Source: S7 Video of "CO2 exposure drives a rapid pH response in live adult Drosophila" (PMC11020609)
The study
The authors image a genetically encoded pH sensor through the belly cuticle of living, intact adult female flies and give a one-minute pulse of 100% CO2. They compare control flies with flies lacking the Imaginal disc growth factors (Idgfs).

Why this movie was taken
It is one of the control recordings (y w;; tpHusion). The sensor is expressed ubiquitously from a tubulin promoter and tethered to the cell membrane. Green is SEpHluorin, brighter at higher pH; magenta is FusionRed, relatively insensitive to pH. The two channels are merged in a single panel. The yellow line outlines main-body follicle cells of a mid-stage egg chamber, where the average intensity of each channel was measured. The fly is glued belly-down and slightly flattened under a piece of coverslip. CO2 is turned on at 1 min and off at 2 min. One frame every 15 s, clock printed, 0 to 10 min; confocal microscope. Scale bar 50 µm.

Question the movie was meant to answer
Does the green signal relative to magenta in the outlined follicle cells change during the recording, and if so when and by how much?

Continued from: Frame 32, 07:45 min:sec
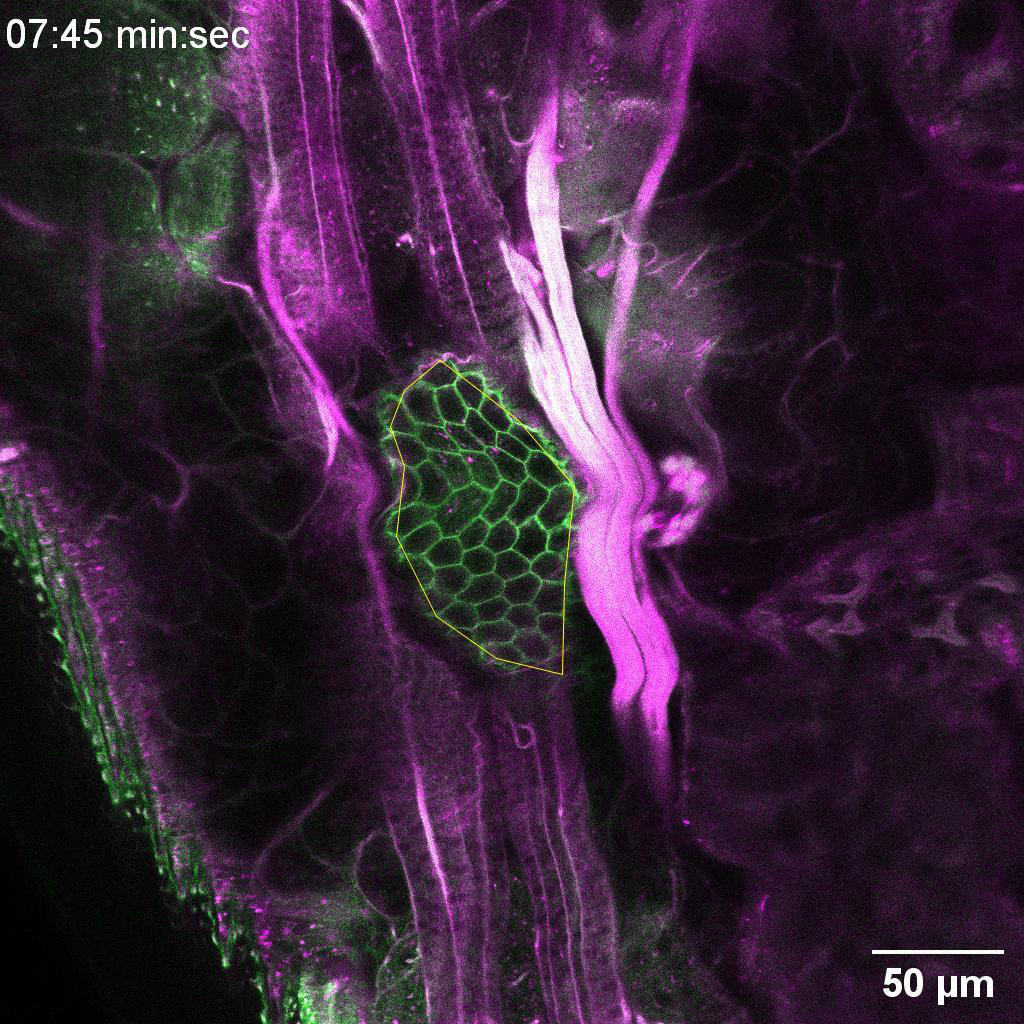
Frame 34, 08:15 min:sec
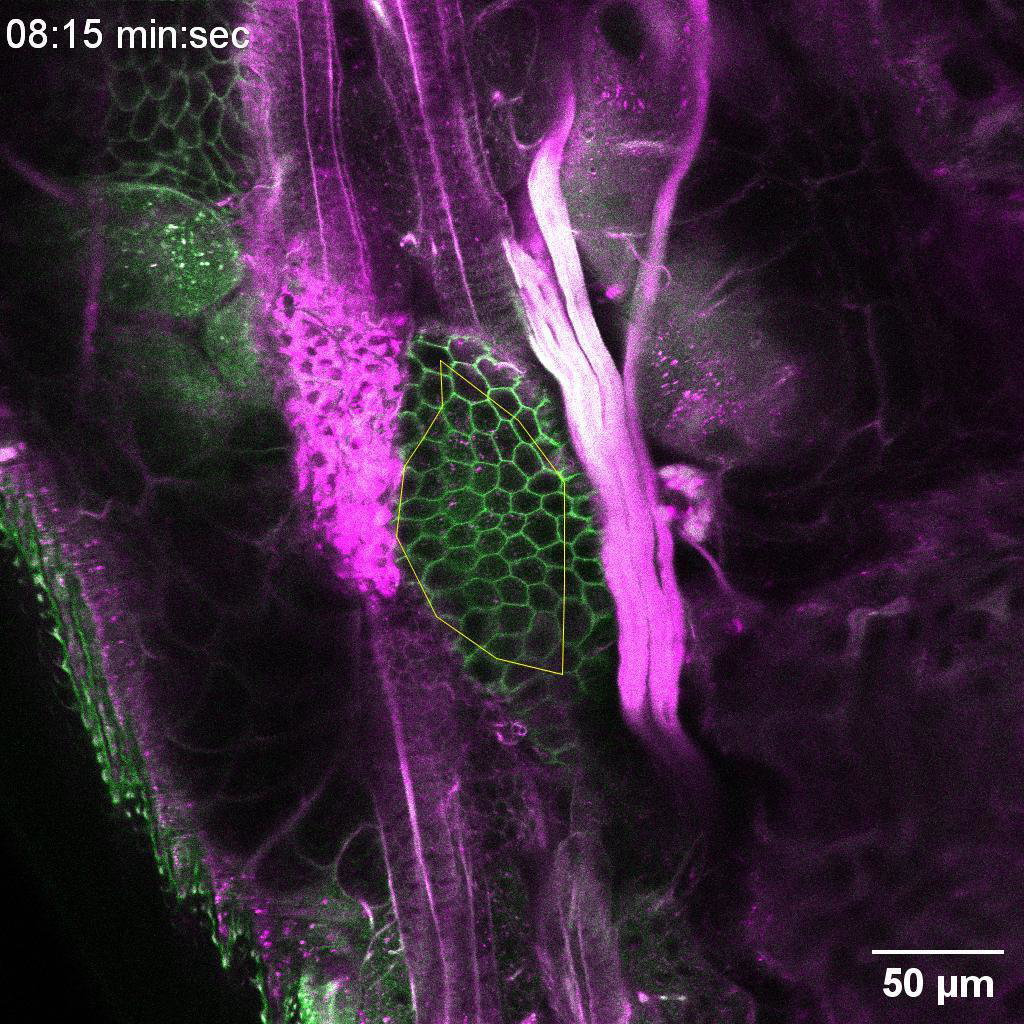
The follicle cells stay alkaline more than six minutes after the gas ended: SEpHluorin keeps dominating over FusionRed along their membranes at 08:00 and 08:15, with no clear shift in balance by eye.

Muscle-driven movement carries the chamber back into broader view. Its exposed patch is still small at 08:00, then extends beyond the outline by 08:15, too fast for growth. The slanted mid-chamber cells of 07:45 become regular polygons as the neighbouring band loses its kink, again fitting jerks during the scan. Hazier central cells with FusionRed-rich puncta fit a more tangential cut.

The perforated tissue returns to the flank by 08:00, so it had probably only slipped out of focus, and at 08:15 it abuts the outline with little overlap. A second polygonal epithelium emerges beyond it, probably follicle cells of another egg chamber. The rounded profiles alongside may therefore be ovarian too, perhaps germline. Its fainter, more balanced outlines could reflect depth rather than lower pH.

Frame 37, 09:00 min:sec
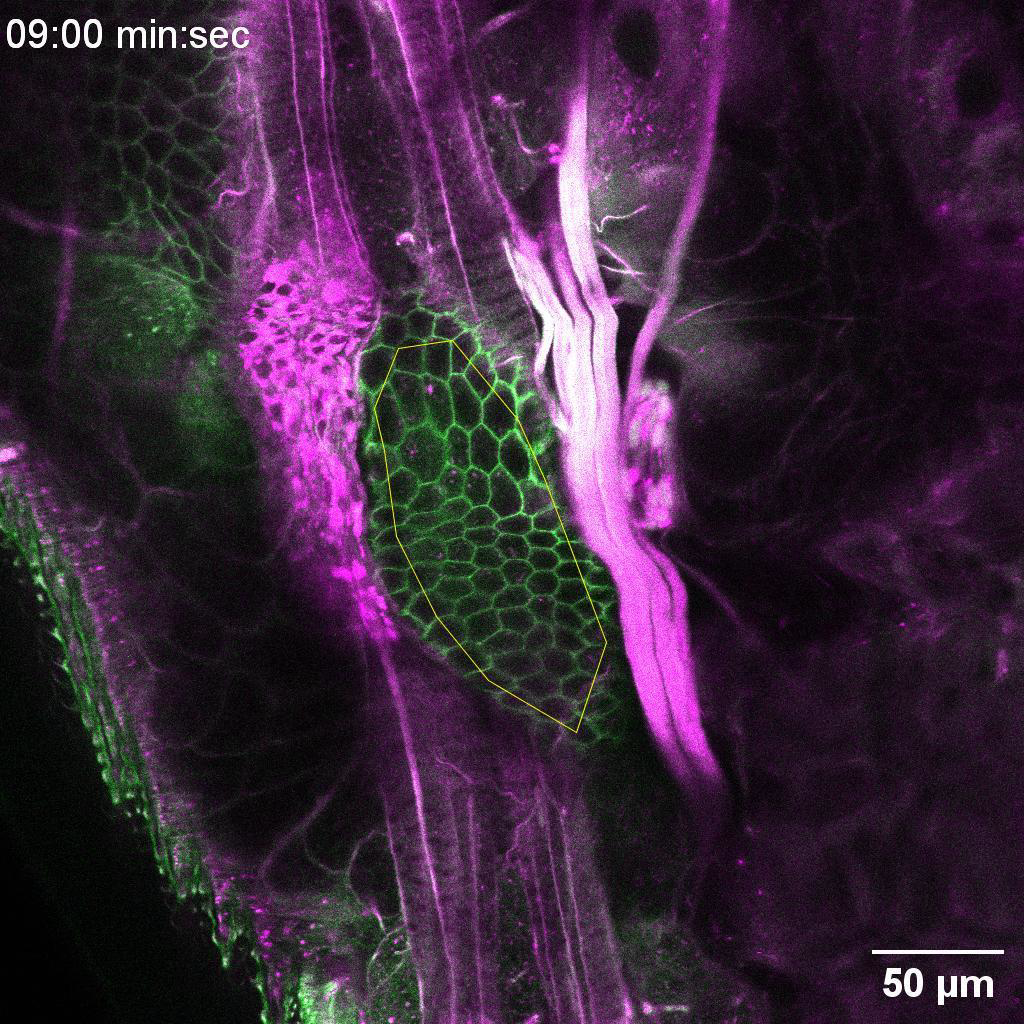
The follicle cells keep their recovered alkalinity seven minutes after the gas ended. SEpHluorin dominates over FusionRed along their membranes at every step to 09:00, even as different parts of the sheet come into focus, so pH control appears to hold through the movement. The fibrous band also holds the pale upper part and FusionRed-dominated lower part that it had before the gas, so it too has recovered and is stable.

Muscle still pushes the abdominal organs about. The chamber shifts modestly through 08:45, then exposes a longer sheet by 09:00. Its upper cells now look elongated and a row below them flattened. The tubular profile beside the band is drawn out level with the elongated cells, and the band bends near the flattened row. Unrelated tissues distorted at matching levels again favour movement during the scan over epithelial remodelling.

The perforated tissue narrows and streaks along the flank but stays outside the outline, so its FusionRed should contribute little to the follicle-cell average.

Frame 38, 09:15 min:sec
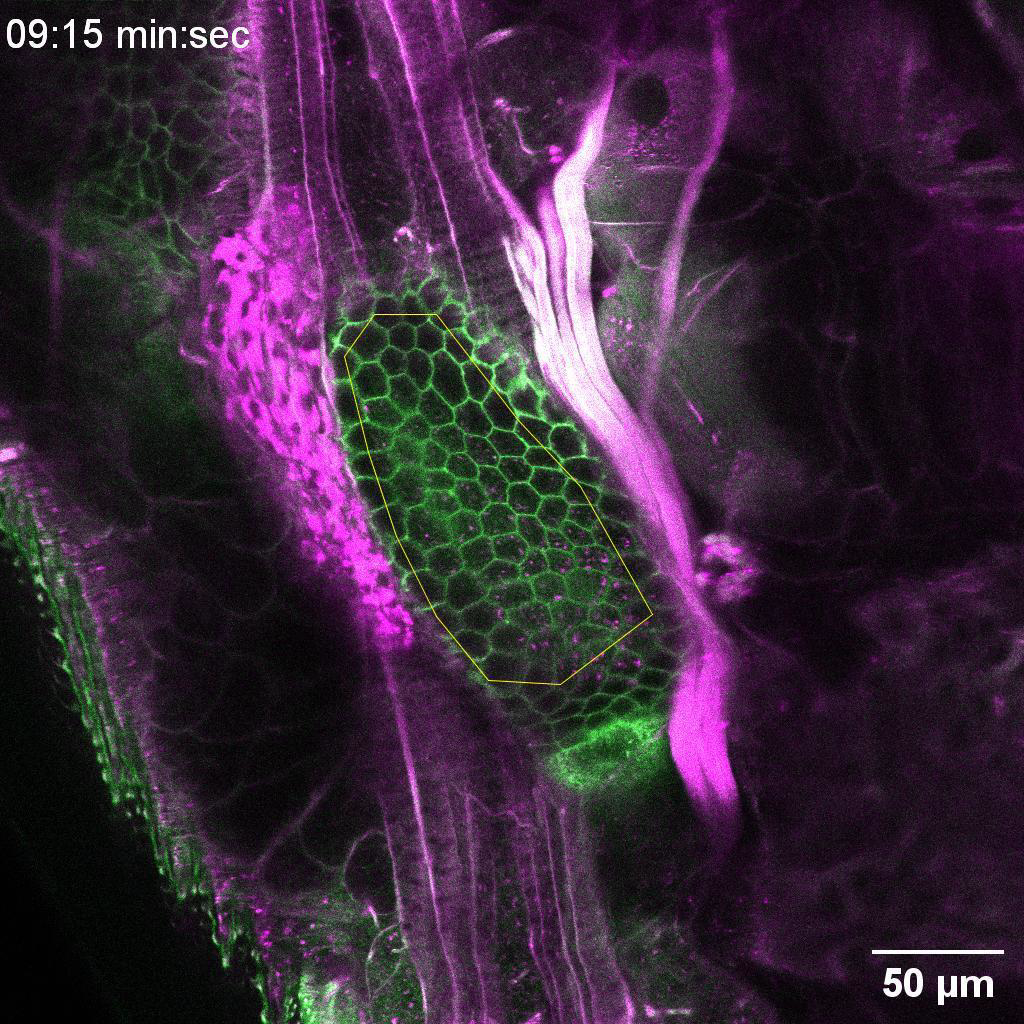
The follicle cells remain alkaline, with SEpHluorin still dominating over FusionRed along their membranes more than seven minutes after the gas ended. Muscle-driven movement has meanwhile rolled or lifted the chamber, bringing more of its lower end into focus. The elongated and flattened cells of 09:00 are mostly regular polygons again, so those shapes were not lasting remodelling.

FusionRed-rich puncta reappear inside many lower cells, as they did near 06:00. Their return with a new section fits acidic endosomes or lysosomes at a particular cell depth, rather than fresh acidification.

A SEpHluorin-rich patch comes into view again beyond the lowest cell rows, larger and brighter than the ones glimpsed there at 00:30 and 06:00. It is probably en face membrane of terminal follicle cells or of a neighbouring chamber, revealed by the chamber's position. Its earlier glimpses argue against sudden local alkalinisation, and the patch lies outside the outline.

The tubular profile closes into a ring again while the band narrows and bends beside the chamber's lower end, perhaps twisted or partly out of focus.

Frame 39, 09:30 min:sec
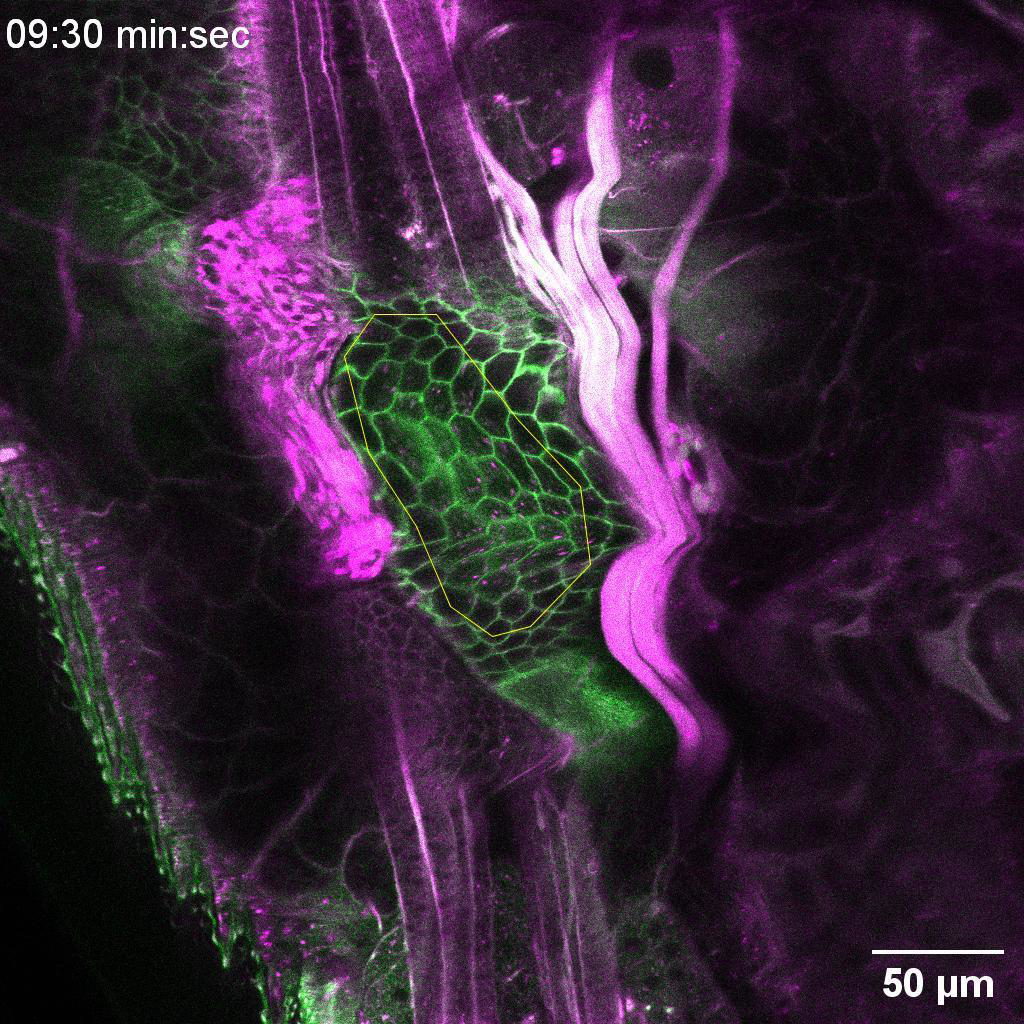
The follicle cells remain alkaline seven and a half minutes after the gas ended, with SEpHluorin still dominating over FusionRed along their membranes despite one of the stronger displacements so far. Muscle contraction has probably drawn the abdominal contents together. The chamber's lower end, the perforated tissue's tip and the tubular ring all move toward the chamber's upper end, while the fibrous band buckles into deep waves.

Cells across the lower sheet are sheared into slivers level with the band's sharp kink. FusionRed-rich puncta there are drawn into short dashes along the same direction. Acidic organelles would hardly stretch in concert with their cells, so motion during the scan explains this better than remodelling. The larger upper cells may be distorted likewise.

The small-celled epithelium beside the lower flank, seen there at 02:30 and 07:30, is again in focus as the chamber moves off it, perhaps epidermis or another ovarian epithelium. Its FusionRed-leaning outlines may reflect depth or expression, so they do not show lower pH.

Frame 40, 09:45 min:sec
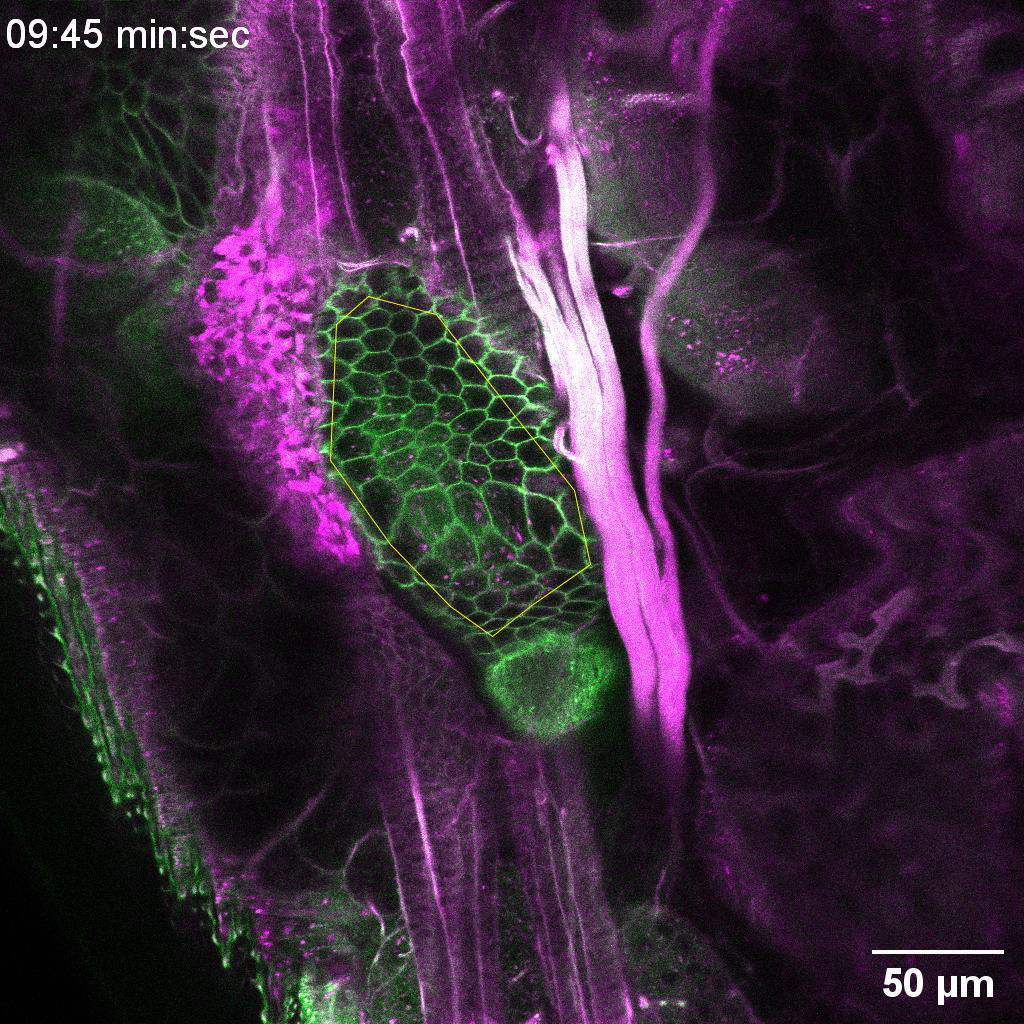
The follicle cells stay alkaline as the abdominal contents spring back from the 09:30 displacement. SEpHluorin still dominates over FusionRed along their membranes, so nearly eight minutes after the gas ended there is no sign of a second acid load.

The upper epithelium reaches farther up and forms regular polygons again, while the deeply buckled fibrous band is nearly straight. The band may have been re-extended passively as its neighbours relaxed, though its own tension could contribute. The striped muscles above the chamber kink together at one level, so the body wall itself jerked during the scan and its muscle may be involved. A row of lower cells looks enlarged along the chamber's length, probably stretched by motion during the scan because the cells above and below stay small.

The SEpHluorin-rich patch beyond the lower end becomes a rounded profile with a dimmer centre, favouring a distinct domed structure, perhaps a neighbouring chamber's tip, over folded membrane. The small-celled epithelium nearby hardly moves, which favours epidermis attached to cuticle over ovarian tissue.

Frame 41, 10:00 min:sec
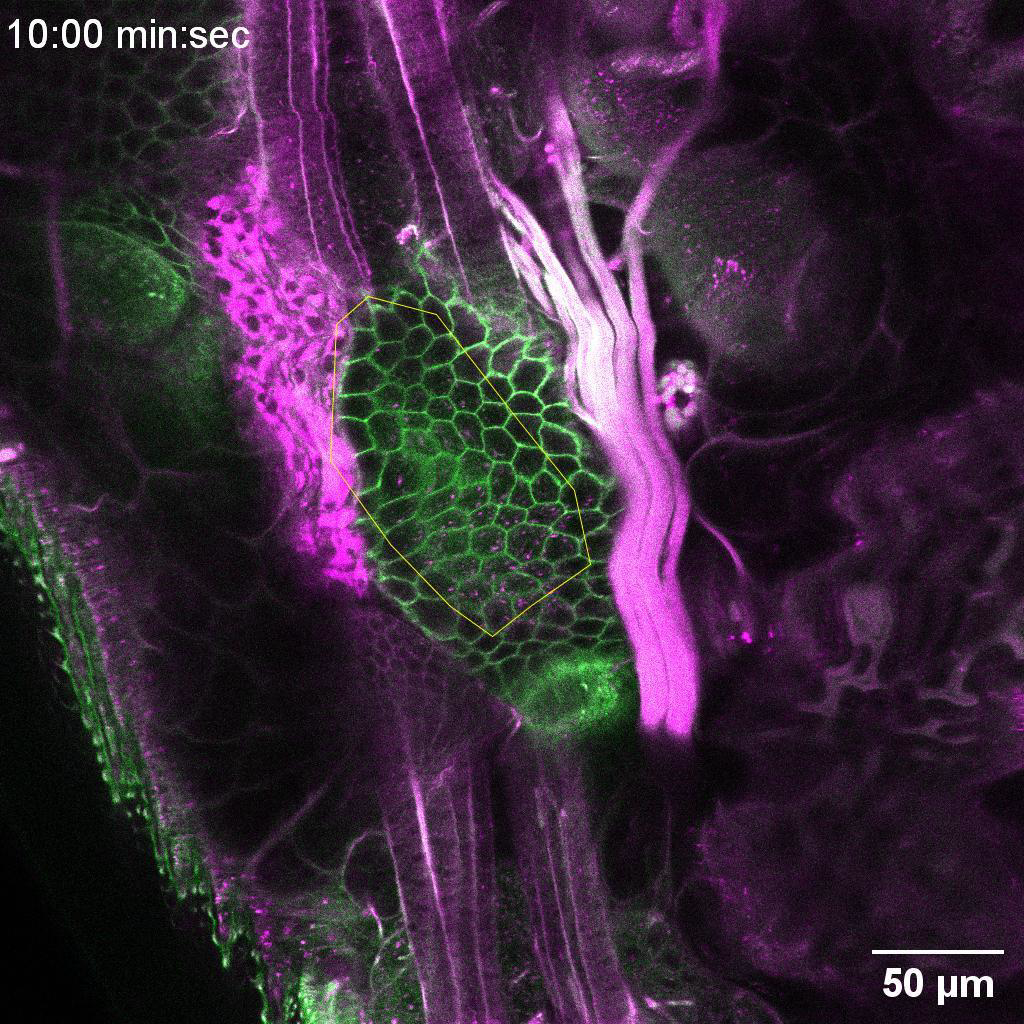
The follicle cells end the recording alkaline, eight minutes after the gas ended, with SEpHluorin back at about its resting level. Across the movie, one CO2 pulse acidified them within 15 s of onset and cut SEpHluorin relative to FusionRed to less than a third of baseline, with the low at 01:45–02:00. The rise began by 02:15, passed half of the loss at about 03:15 and reached baseline near 05:00. CO2 loss, perhaps helped by acid extrusion, appears sufficient to restore a stable state. The ratio ends about a fifth above baseline because FusionRed has faded, probably by bleaching, so it does not show an alkaline overshoot. No calibration gives the pH drop.

Muscle still moves the organs. The chamber shifts toward the fibrous band, which bends around its flank, and the enlarged lower cells of 09:45 are ordinary polygons again, confirming transient distortion. The perforated tissue follows and slightly enters the outline, where its FusionRed could lower the measured ratio without any follicle-cell acidification. A beaded ring beside the band is probably a tubular organ cut across. The domed structure below flattens, while the small-celled epithelium stays put, again favouring epidermis.

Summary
Follicle cells hold a resting pH by buffering and acid–base transport, while the tracheae and permeable membranes exchange CO2. Before the gas, SEpHluorin dominated over FusionRed along their membranes (00:00–01:00) as muscle contractions shifted the egg chamber. CO2 came on at 01:00. Body-wall muscle below the chamber had already lost some SEpHluorin in that frame; the follicle cells followed by 01:15 and were FusionRed-dominated by 01:45. CO2 was probably hydrating to bicarbonate and protons faster than the cells could compensate. The low came at 01:45–02:00, and recovery began within 15 s of the gas ending. About half of the loss was regained by 03:15, four fifths by 04:00, and baseline by about 05:00, probably through CO2 loss with or without acid extrusion. The cells then stayed alkaline to 10:00. The fibrous band and body wall lost and regained SEpHluorin too, so the acid load was body-wide. Large movements nearly stopped during the pulse and resumed strongly at 03:30, so CO2 probably quieted muscle. Slanted or flattened follicle cells reverted within a frame or two, which fits motion during scanning, not remodelling.

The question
Yes, SEpHluorin falls relative to FusionRed and then recovers. In the outlined cells, net of background, the ratio is 0.70 of baseline at 01:15, 0.43 at 01:30, 0.29 at 01:45 and lowest at 02:00 (0.28, about a 3.5-fold drop). It is 0.34 at 02:15, 0.50 at 02:45, 0.75 at 03:30, 0.88 at 04:00 and 1.0 at 05:00, with no second drop. SEpHluorin itself falls to about a quarter while FusionRed loses only about 15%, which argues against focus loss. The movie answers "whether" and "when" to within 15 s frames, and "how much" as a display-scaled ratio; without calibration it gives no pH. Changing outlined cells and intruding perforated tissue also affect the average. Two other control recordings show a similar fall, lowest at 01:45–02:00. In one, recovery to baseline takes until about 08:30, so recovery rate varies between flies.

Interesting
1. The ratio ends about 20% above baseline, which looks like an alkaline overshoot, but SEpHluorin only returns to its resting level. FusionRed falls by about a fifth, and it also falls in the stationary body wall, so bleaching is the likelier cause. Of two other controls, one ends with SEpHluorin about a quarter above its start and one does not. Confidence that this movie shows no overshoot is moderate. Calibrated ratios with bleaching correction, with transporters inhibited, would test it.

2. Tissues differ in timing. Body-wall muscle acidifies first, perhaps because gas reaches it sooner or arrived during that scan. The fibrous band, muscle or nerve, starts to recover more slowly than the follicle cells, but the lag is clear only until about 03:15. By about 05:45 its gradient, pale above and FusionRed-dominated below, is back near that of 00:00. Differences in CO2 clearance or buffering could explain this. Confidence is low to moderate, as the band's FusionRed is near saturation; tissue-specific sensors and faster volumetric imaging would test it.

3. Strong movement returns at 03:30, when about two thirds of the follicle-cell loss has been regained. The perforated tissue moved 12–31 µm between baseline frames, 2–3 µm at 01:45–02:15, and 26 µm at 03:30. In isolated tracts ovarian muscle layers contract with their own myogenic rhythm (PMC1526757), so if they drive this movement, CO2 or acid may act on muscle directly and not only through nerves. The quieting is fairly certain, its mechanism not. Calcium imaging of muscle and motor neurons during CO2, against nitrogen hypoxia, could separate these.

